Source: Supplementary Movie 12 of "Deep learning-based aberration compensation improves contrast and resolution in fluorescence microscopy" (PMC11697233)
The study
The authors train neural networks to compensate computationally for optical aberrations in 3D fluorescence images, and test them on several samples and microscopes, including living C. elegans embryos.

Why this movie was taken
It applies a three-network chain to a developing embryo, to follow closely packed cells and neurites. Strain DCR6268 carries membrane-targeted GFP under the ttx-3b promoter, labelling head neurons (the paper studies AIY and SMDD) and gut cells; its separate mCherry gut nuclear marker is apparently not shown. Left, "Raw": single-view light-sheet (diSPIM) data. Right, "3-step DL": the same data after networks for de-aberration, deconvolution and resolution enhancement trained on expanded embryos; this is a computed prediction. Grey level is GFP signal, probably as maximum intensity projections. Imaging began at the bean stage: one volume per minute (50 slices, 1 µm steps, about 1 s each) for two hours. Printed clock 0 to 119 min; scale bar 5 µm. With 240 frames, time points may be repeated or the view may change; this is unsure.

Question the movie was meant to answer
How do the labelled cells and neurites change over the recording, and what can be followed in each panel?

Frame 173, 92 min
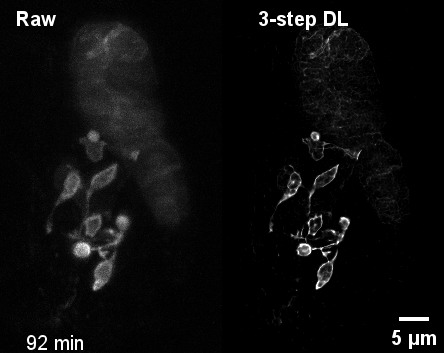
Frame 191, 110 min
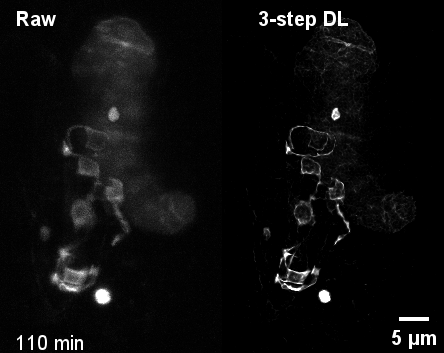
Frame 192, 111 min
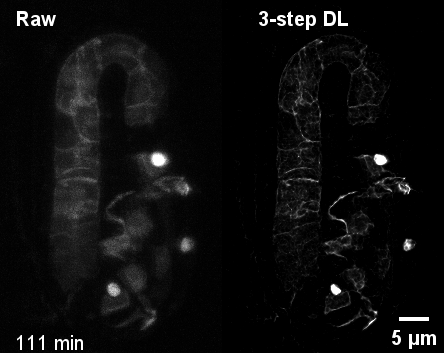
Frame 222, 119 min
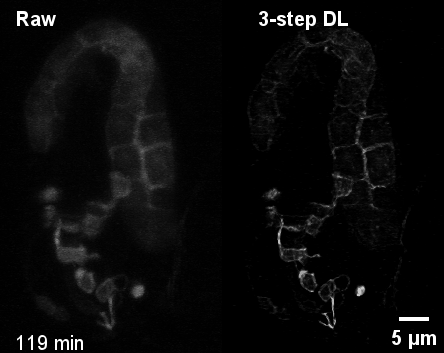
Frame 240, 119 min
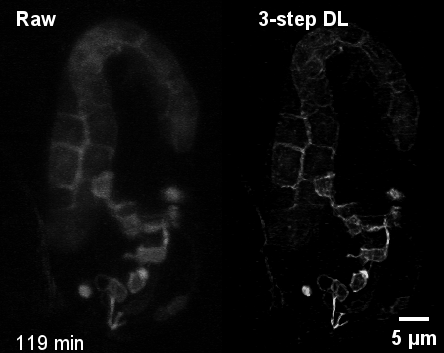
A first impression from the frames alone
The apparent head reversal at 110–111 min may be a half roll without any reversal. The notes infer an end-for-end reversal from the order and brightness of the compact bodies. The gut suggests a simpler reading. At 82 min a short gut limb lies directly behind the labelled neurons and a long rear limb runs alongside them on one side. At 111 and 119 min the same layout seems present in mirror image: neurons beyond the short limb, long limb on the opposite side. A half roll gives this without moving the head. The body levels at 110 and 111 min also match roughly in the same order. This reading requires the gut-side body to look much brighter after the roll, which depth might explain but which conflicts with its earlier constant dimness. The wide gut cells in the long limb at 119 min leave the question open. The choice changes which end of the gut is called front and the late identities of all corpses.

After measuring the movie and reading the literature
The head really turned; a half roll fails
In this one embryo, the order of the nerve ring and the cells behind it along the egg flips between 110 and 111 minutes, so the head really changed direction; a simple roll about the long axis cannot do that.

The first reader asked whether the head reversal at 110-111 min could be a half roll. A roll about the egg's long axis swaps sides but cannot change the order of structures along that axis. The decisive test, following gut nuclei at intervals of seconds, cannot be run on this movie. Two tests can: order along the egg, and which gut limb is the thick front one. Everything below concerns one embryo and one event.

Before the change the head points down. The gut is on top; below it come a rear loop, a chain of cell bodies including AIY and SMDD as the paper labels them to 100 min, then a transverse bundle taken as the nerve ring. From 111 min the series runs the other way. Ring-minus-loop height is positive in nine of nine frames scored at 101-110 min and negative in six of six at 111-118 min. These points were placed by eye; the raw panel shows the same order in five frames inspected. An automatic version is weak: 7 of 10 and 6 of 8 frames in the expected direction, with many wrong lines picked. Registration failed its own control.

The brightest raw body lies low at 110 min and high at 111, 112 and 117 min. It is on the expected side of the ring in 13 of 15 frames, wrong at f185 and f196. It reads dimmer at 113-116 min, so brightness alone would not settle identity.

The gut agrees. At 119 min the long limb has the larger cross-section in eight of eight paired rows, as the head-side limb did in eight of eight at 33 and 47 min. Near the bend the difference is small, and half-maximum width did not separate the limbs (5 of 8 rows). The half roll would make the thinner limb the front gut.

How the head turned is untested. At 101-110 min head height and rear-gut position move oppositely (r=-0.96, nine frames), so the worm may slide along its fold and could have gone nose-first around the bottom pole. Volumes a minute apart cannot show that.

So the side swap was seen correctly, but the half-roll reading is not supported. The paper's AIY/SMDD series ends at 100 min and the passages and figures opened do not discuss the event. Large head movements are known: the anterior end explores the full eggshell (PMC9448323). Two other movies could not test it.

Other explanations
1. Half roll without reversal (the finding), about 6%. For: limb sides swap, bodies lie at broadly similar heights, the short limb is above the neurons in projection. Against: a roll keeps order along its axis, yet the order inverts (15 of 15 scored frames), and it makes the thinner limb the front gut (8 of 8 rows). It also needs the low body to fall from 46,972 to 18,799 in a minute; this is weak alone, since the top body also fell from about 40k to 25k within two minutes.

2. Head folded back by 180 degrees with the gut ends unchanged, about 3%. Against: the thicker limb's end also lies low, with the rear loop near it.

3. Montage, mirroring or view change between 110 and 111 min, about 1%. Against: successive one-minute frames; rotations occur only at 33, 47 and 119 min.

4. Restoration artefact, under 1% for neuron order: visible in raw at 5 frames inspected.

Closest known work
Nearest: PMC9448323 (opened in passages). In moving embryos the anterior end 'explored the full eggshell volume' and dorsal-ventral flips occur 3-4 times per minute at 530 min. Same: fast head repositioning inside the egg. Differs: seam-cell nuclei, mostly from 530 min, no gut and nerve-ring labels. Left as new: at most one labelled example, not a new phenomenon.
PMC4764590 (opened in passages): untwisting moving embryos with nose and tail landmarks; no such event in the passages read.
PMC4817974 (opened in passages): gut ring anatomy; says embryos move and roll within the eggshell.

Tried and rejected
- Image registration of the neuron pattern: failed its control (pre-pre pairs 53% same orientation), so its pre-post result (56%) has no weight.
- Automatic polarity from the strongest transverse bundle: the restored-panel version locked onto the printed label in most frames. In raw, most signal lay above the bundle in 7 of 10 frames at 101-110 min (21 of 34 at 77-110) and below it in 6 of 8 at 111-118 min. The direction fits reversal, but the detector often picked other lines, so this is weak.
- Restored-panel body detector: missed many bodies; replaced by raw.
- Fixed-threshold and half-maximum gut measures: broken up by bright cell borders; replaced by the averaged-area measure, which passed the 33 and 47 min control. That measure was chosen after the others were unclear.
- First 3D reconstruction started one view early; redone.

